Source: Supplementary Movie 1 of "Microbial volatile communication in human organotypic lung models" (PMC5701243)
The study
The authors build a microscale model of the human bronchiole, with a central airway lumen lined by bronchial epithelial cells and two side lumens lined by lung microvascular endothelial cells, in a collagen gel containing lung fibroblasts. They use it to test host responses to microbes, including the fungus Aspergillus fumigatus.

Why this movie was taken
It is an example of the white blood cell assay, wild-type fungus condition. Spores were put in the central lumen 18 h earlier and had grown into hyphae. Human polymorphonuclear leukocytes (PMNs, mostly neutrophils), mixed with the nuclear dye Hoechst, were then added to the side lumens. Greyscale; bright dots are Hoechst-stained nuclei, which may include cells other than PMNs. The wide band crowded with dots appears to be a side lumen (formed with a 280 µm rod); which side the central lumen lies on is not labelled. Methods: 4× objective, three z-planes flattened. One frame every 5 min; printed clock 0.0 to 5.0 h. No scale bar.

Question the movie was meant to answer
What do PMNs in a side lumen do over time when the airway lumen is infected, and do any movements have a preferred direction?

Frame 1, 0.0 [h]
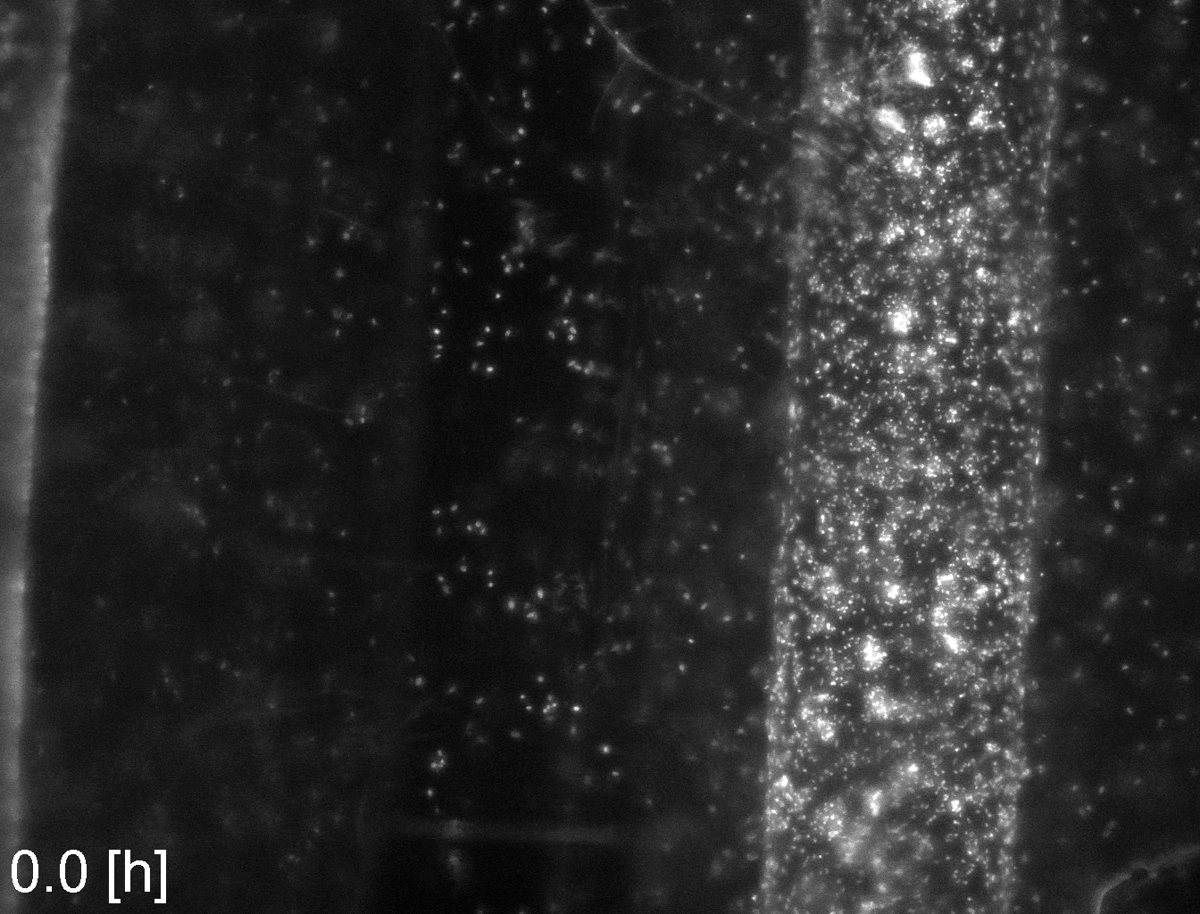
This is a model bronchiole during a fungal infection. Normally, microvascular endothelium lines the side lumen and acts as a vessel wall, while bronchial epithelium faces the airway lumen; collagen containing fibroblasts separates the two. In other inflamed tissues, neutrophils adhere to activated endothelium, squeeze through it and crawl along gradients of attractants such as IL-8, leukotriene B4 or fungal products. After 18 h, *Aspergillus* hyphae and the epithelium they injure could supply such signals. The experiment asks whether PMNs leave the vessel, and whether they head for the airway or spread equally on both sides.

At the start, most stained cells are still confined to the side lumen. They fill it as a dense suspension of small nuclei, with brighter clumps that are probably aggregated leukocytes. Nuclei lined up along both lumen edges may be endothelial cells, which Hoechst would also stain, or PMNs against the wall. At the far edge of the wider gel a second, moderately bright wall with a scalloped margin comes into view; it is probably the epithelium-lined airway, which would make the wider gel the tissue between vessel and airway.

The collagen on both sides already holds scattered, sparser nuclei, fibroblasts or PMNs that entered earlier, which set the baseline for later arrivals. One long, branched filament crosses the wider gel and ends at the upper side-lumen wall. Its branching suggests a hypha that has already reached the vessel, but one still image cannot exclude a collagen strand, nor show migration.

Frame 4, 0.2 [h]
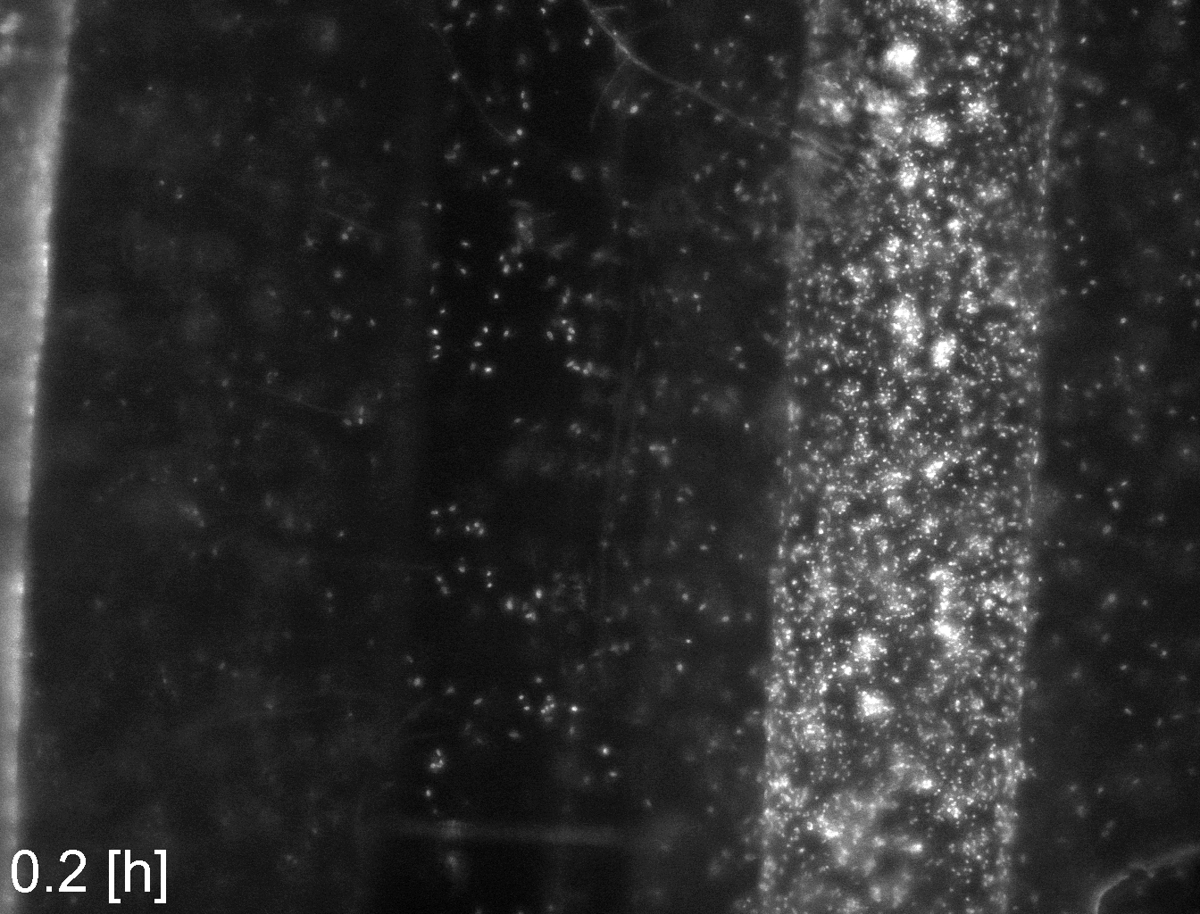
The PMNs are rearranging inside the side lumen but have not visibly begun to leave it. Over roughly 15 minutes the evenly spread suspension becomes patchier, with small groups and cell-poor gaps. Midway along the lumen, a loose group beside an existing aggregate tightens into a second compact clump, while other aggregates shift or change shape. Activated neutrophils are known to stick together through β2 integrins and to recruit one another with leukotriene B4, so this may be early clustering. Settling or residual flow after loading could also gather cells, and five-minute sampling is too coarse to follow individuals in this crowd.

Nuclei in the collagen mostly hold their positions. Neutrophils crawling at several micrometres per minute, as in other gels, would have moved clearly, so most of these are probably fibroblasts or non-migrating cells. Many nuclei along the lumen edges also stay put, which fits endothelium or firmly adherent leukocytes. There is no directional bias yet.

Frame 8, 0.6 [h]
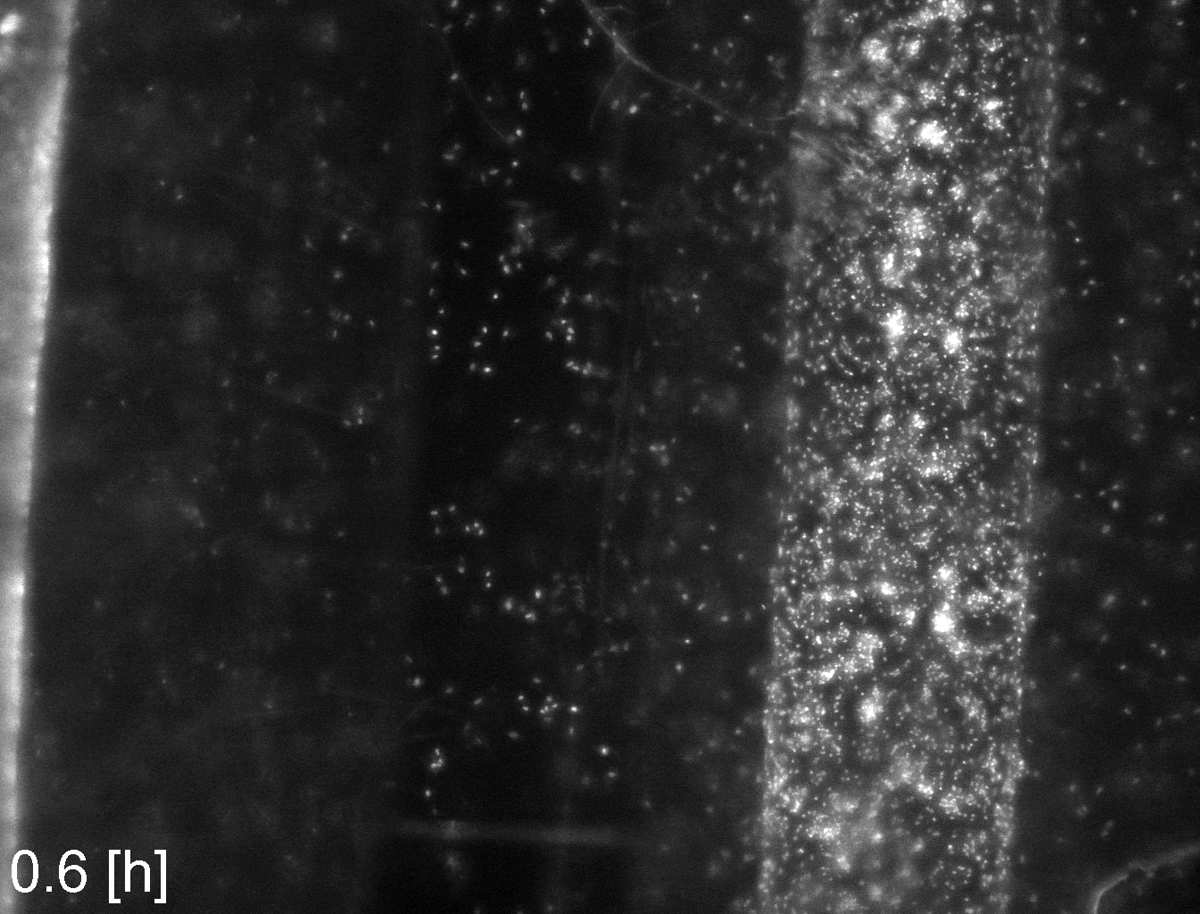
The PMNs are still inside the side lumen, where they keep joining and leaving clusters. The two compact clumps midway along the lumen persist, and the larger one becomes denser. Farther down, an elongated loose group contracts into a tight clump by about 0.5 h, beside a newly cell-poor patch. Meanwhile another small clump just below the middle breaks up, and one near the upper end loosens. Neighbouring groups gather and disperse without a shared direction, so local crawling and cell-cell adhesion, perhaps reinforced by leukotriene B4 as in neutrophil swarms elsewhere, would fit. Settling or small eddies remain possible, because single cells cannot be followed.

Across the wider gel, the probable airway wall has grown roughly 70% brighter since the start. Hoechst diffusing from the side lumen and binding epithelial nuclei would do this, as would a thickening fungal mass; neither is separately marked. Short filaments also begin to show in the gel at the edge nearer that wall.

Where the long branched filament meets the upper side-lumen wall, a bright strand reaches out from the lumen edge and changes shape between frames. This could be the wall deforming or leukocytes pressing into it. Elsewhere nuclei in both gels hold position, and no separate nucleus has clearly left the lumen, so there is still no exit or directional bias.

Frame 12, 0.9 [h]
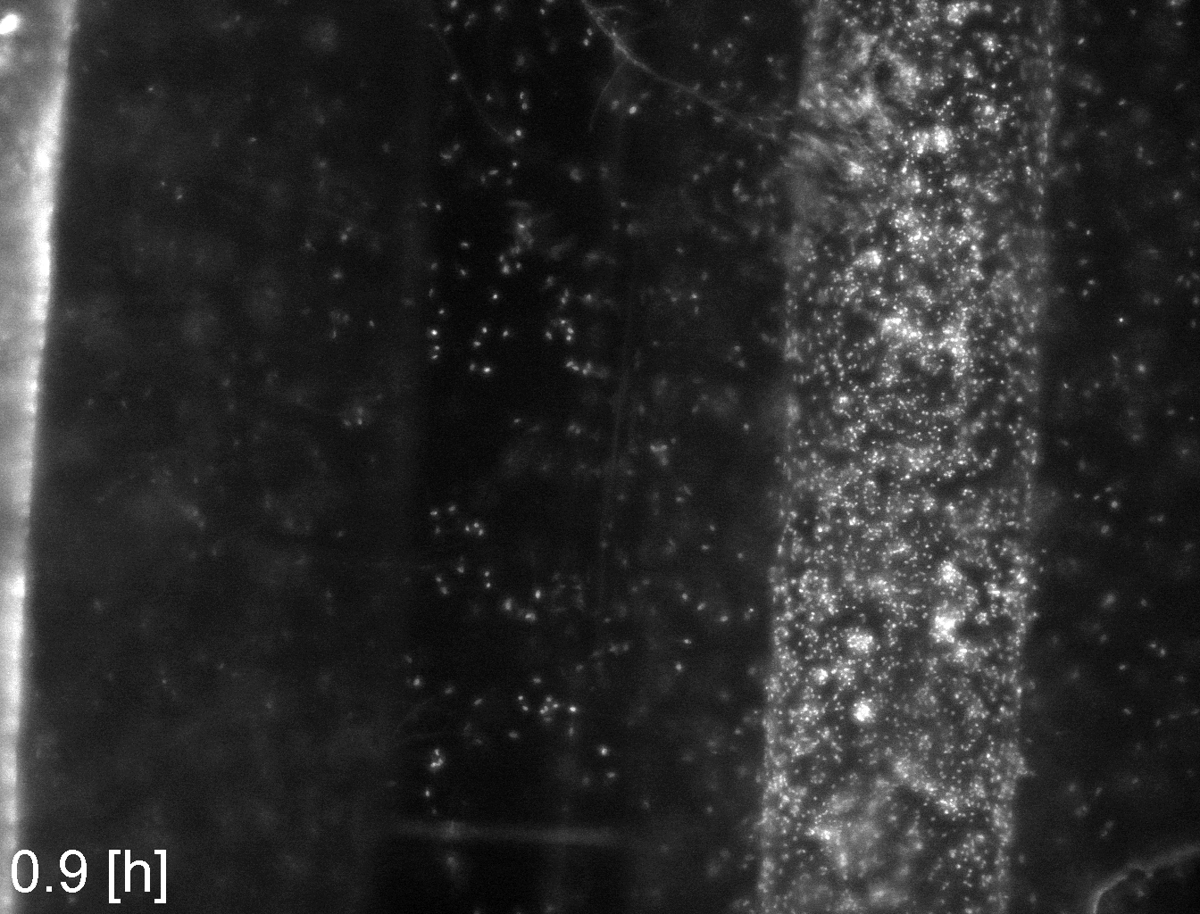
The first PMNs now appear to be leaving the side lumen, at one spot on the wall facing the probable airway. From about 0.75 h the strand at the upper wall breaks up into a few fine, changing specks lying between the lumen edge and the end of the long branched filament, within about 35 µm of the wall if the lumen is 280 µm wide. There are only two or three, so this is a tentative start, but no comparable patch forms elsewhere on either wall. If the filament is a hypha touching the vessel, it could both breach the endothelium and deliver attractant there.

Inside the lumen, PMN clusters turn over. The two compact clumps midway along it hold until about 0.7 h, then loosen into an irregular, more open band, and a large clump nearer the upper end also thins. In the lower half two loose groups tighten into small clumps, while the clump formed around 0.5 h becomes less compact. Such quick dispersal argues against large, stable swarms fixed on a target. In mouse tissues, transient swarms dissolve as neutrophils desensitise to leukotriene B4 [PMC9038224]; that could apply here, but weak adhesion or residual fluid motion could also explain it.

Other nuclei in the gels and along the lumen edges keep their positions.

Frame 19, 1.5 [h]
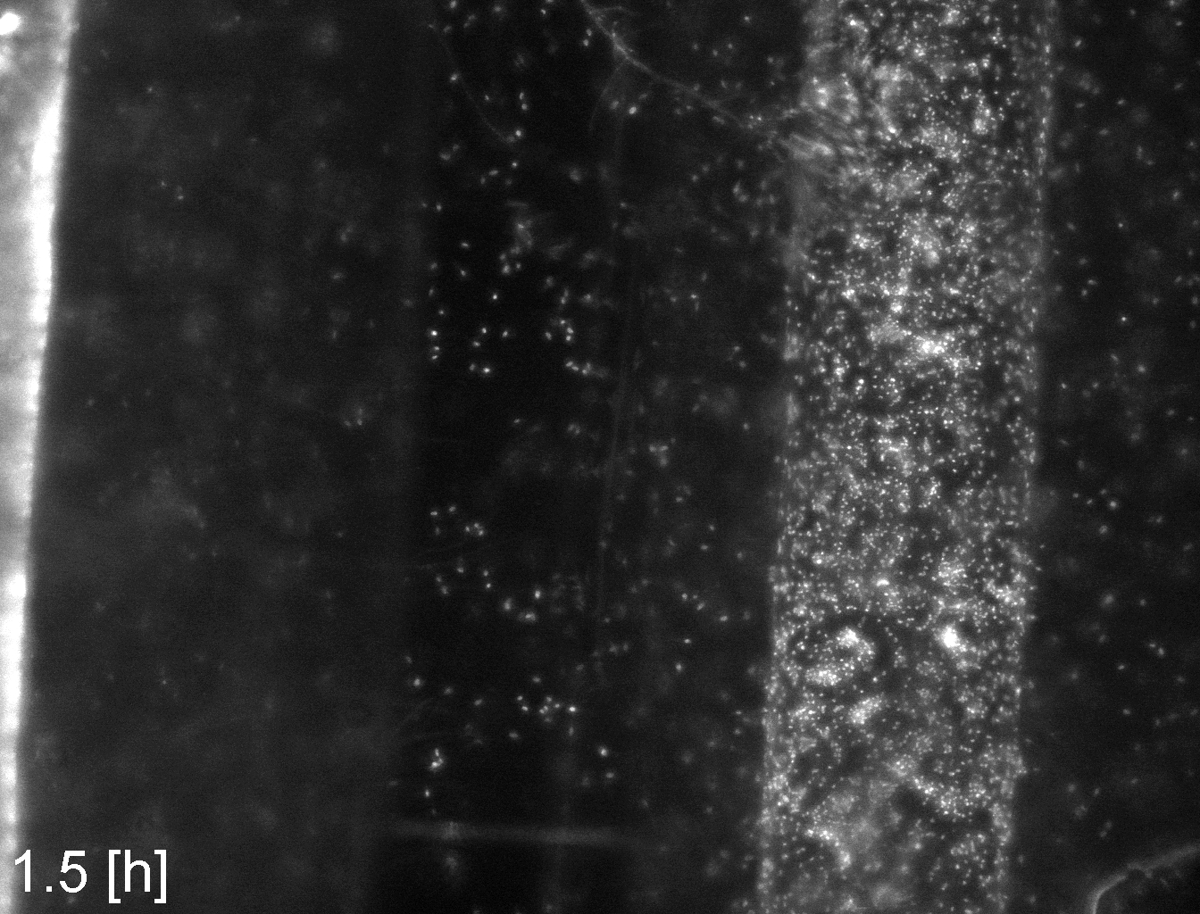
PMNs are now crossing out of the side lumen, in one direction and through one site. At about 1.0 h compact bright nuclei stand clear of the upper wall beside the end of the long branched filament. By 1.4 h about seven lie in the gel there, the farthest about 55 µm out, strung along the filament toward the probable airway. Their positions change from frame to frame, whereas the older gel nuclei around them stay fixed, so these are migrating leukocytes rather than nuclei sharpened by focus. The opposite gel gains no such group. The filament may be serving as the attractant source, as a track or as the breach in the endothelium.

Farther down the wider gel, a new filament emerges at the edge nearer the airway wall from about 1.2 h and extends toward the side lumen. Its tip advances while the part behind stays in place, which is how a hypha grows and not how collagen tightens. This makes the airway side of the gel the likely fungal source.

Most PMNs remain inside, gathering and dispersing. Midway along the lumen the open band contracts into two compact clumps by about 1.2 h, then spreads again into a looser group; the clump near the upper end tightens at about 1.0 h and has largely dispersed by 1.5 h. Brief leukotriene B4 signalling or a target such as dying cells could drive this, but neither is marked.

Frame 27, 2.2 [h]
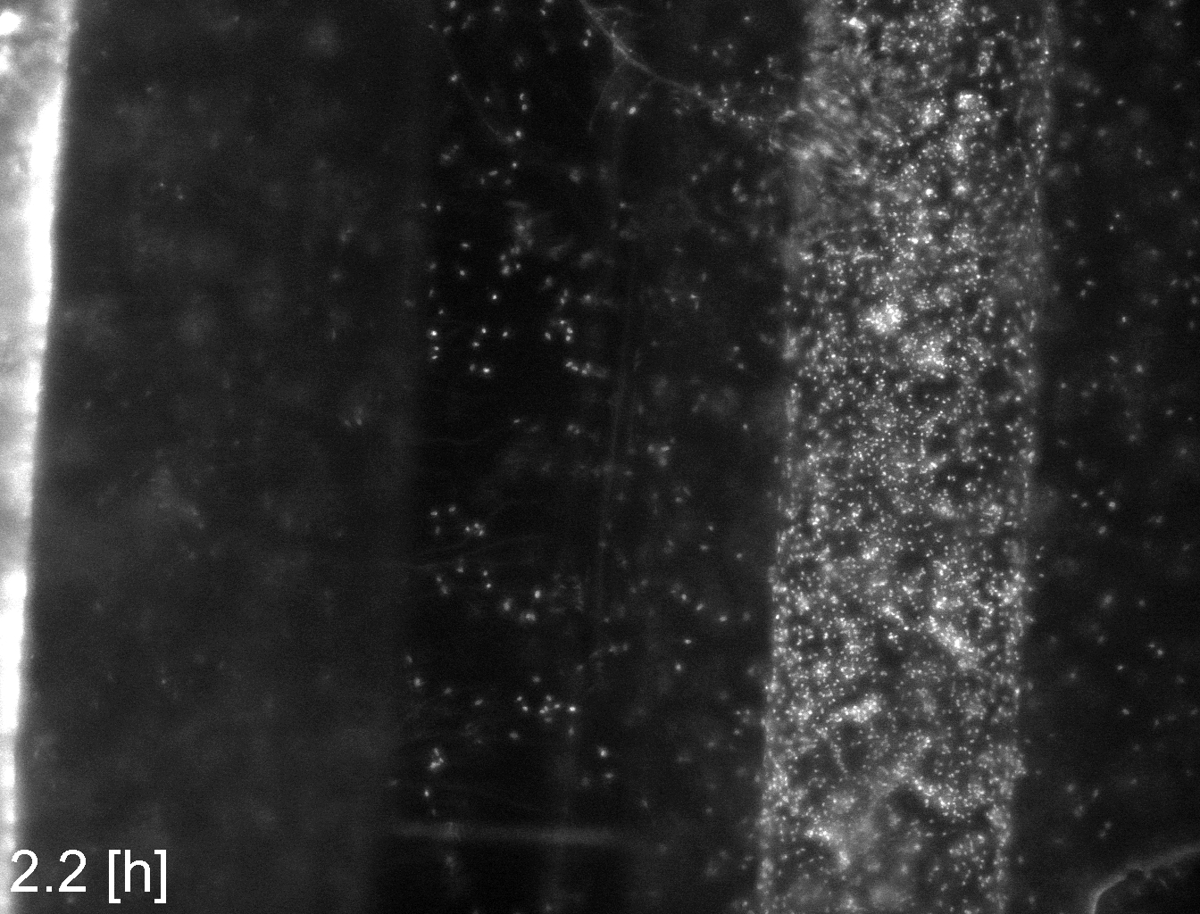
PMN exit is accelerating, and the emigrated cells are advancing along the filament and clustering on it. About a dozen or more extra nuclei lie in the gel by 2.2 h. The farthest are about 80 µm from the wall at 1.75 h and about 105 µm at 2.2 h, a net advance of roughly 1 µm per minute toward the probable airway. They form two tight knots on the filament, and a few others spread through the gel just above it. In microfluidic channels, human neutrophils likewise attach along *Aspergillus* hyphae and swarm on them [PMC5261818], so these knots are probably small swarms on a hypha, perhaps amplified by leukotriene B4. The opposite gel shows no matching influx.

Thin filaments farther down the wider gel also lengthen, their tips moving about 1 µm per minute from the airway-facing edge toward the side lumen. Fungus and leukocytes are therefore approaching each other across the same tissue.

Inside the lumen the PMNs gather a third time midway along it: two compact clumps form by about 1.7 to 1.8 h, then one opens out while the other is still compact at 2.2 h. A lasting local cue, such as dying cells or a sticky patch of wall, could explain this. In the lower half the longest-lived clump loosens into a strand and its neighbour disperses.

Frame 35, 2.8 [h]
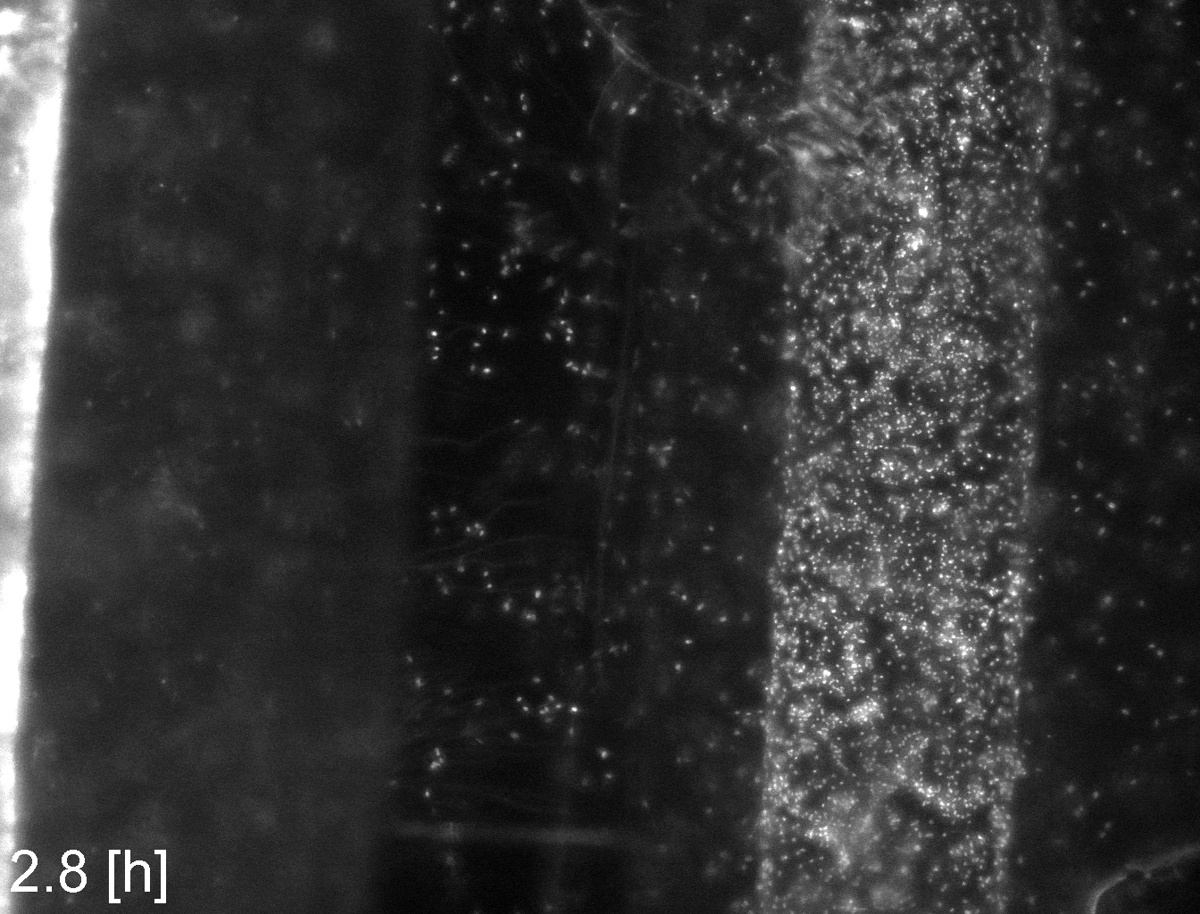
PMNs keep leaving through the same upper site and gathering on the filament beyond it. By about 2.7 h nearly twenty extra nuclei lie in the gel there. The two knots on the filament persist while their cells rearrange, single cells climb above it, and the leading ones move on only slightly, to about 115 µm from the wall. The front is slowing although recruitment goes on, as expected if the cells have found a target and are engaging it. The opposite gel still shows no similar influx.

In the wider gel the filaments are almost certainly *Aspergillus* hyphae: each lengthens at its tip toward the side lumen, bending around nuclei on the way, while its older part keeps its course. Collagen pulled taut or a focus change would reveal a strand along its whole length at once.

Inside the lumen the third midway gathering is let go. Its densest clump opens out by about 2.4 h, and the neighbouring one briefly tightens, then spreads into a band of separate nuclei. Only a small, tight knot forms nearer the upper end from about 2.7 h. The cells are more evenly mixed than at 2.2 h, so whatever held them together is probably waning or being outcompeted. In other work, fungal- or damage-derived attractants can override leukotriene B4 and redirect neutrophils from clusters [PMC9038224], but the movie does not show the exiting cells coming from these clumps.

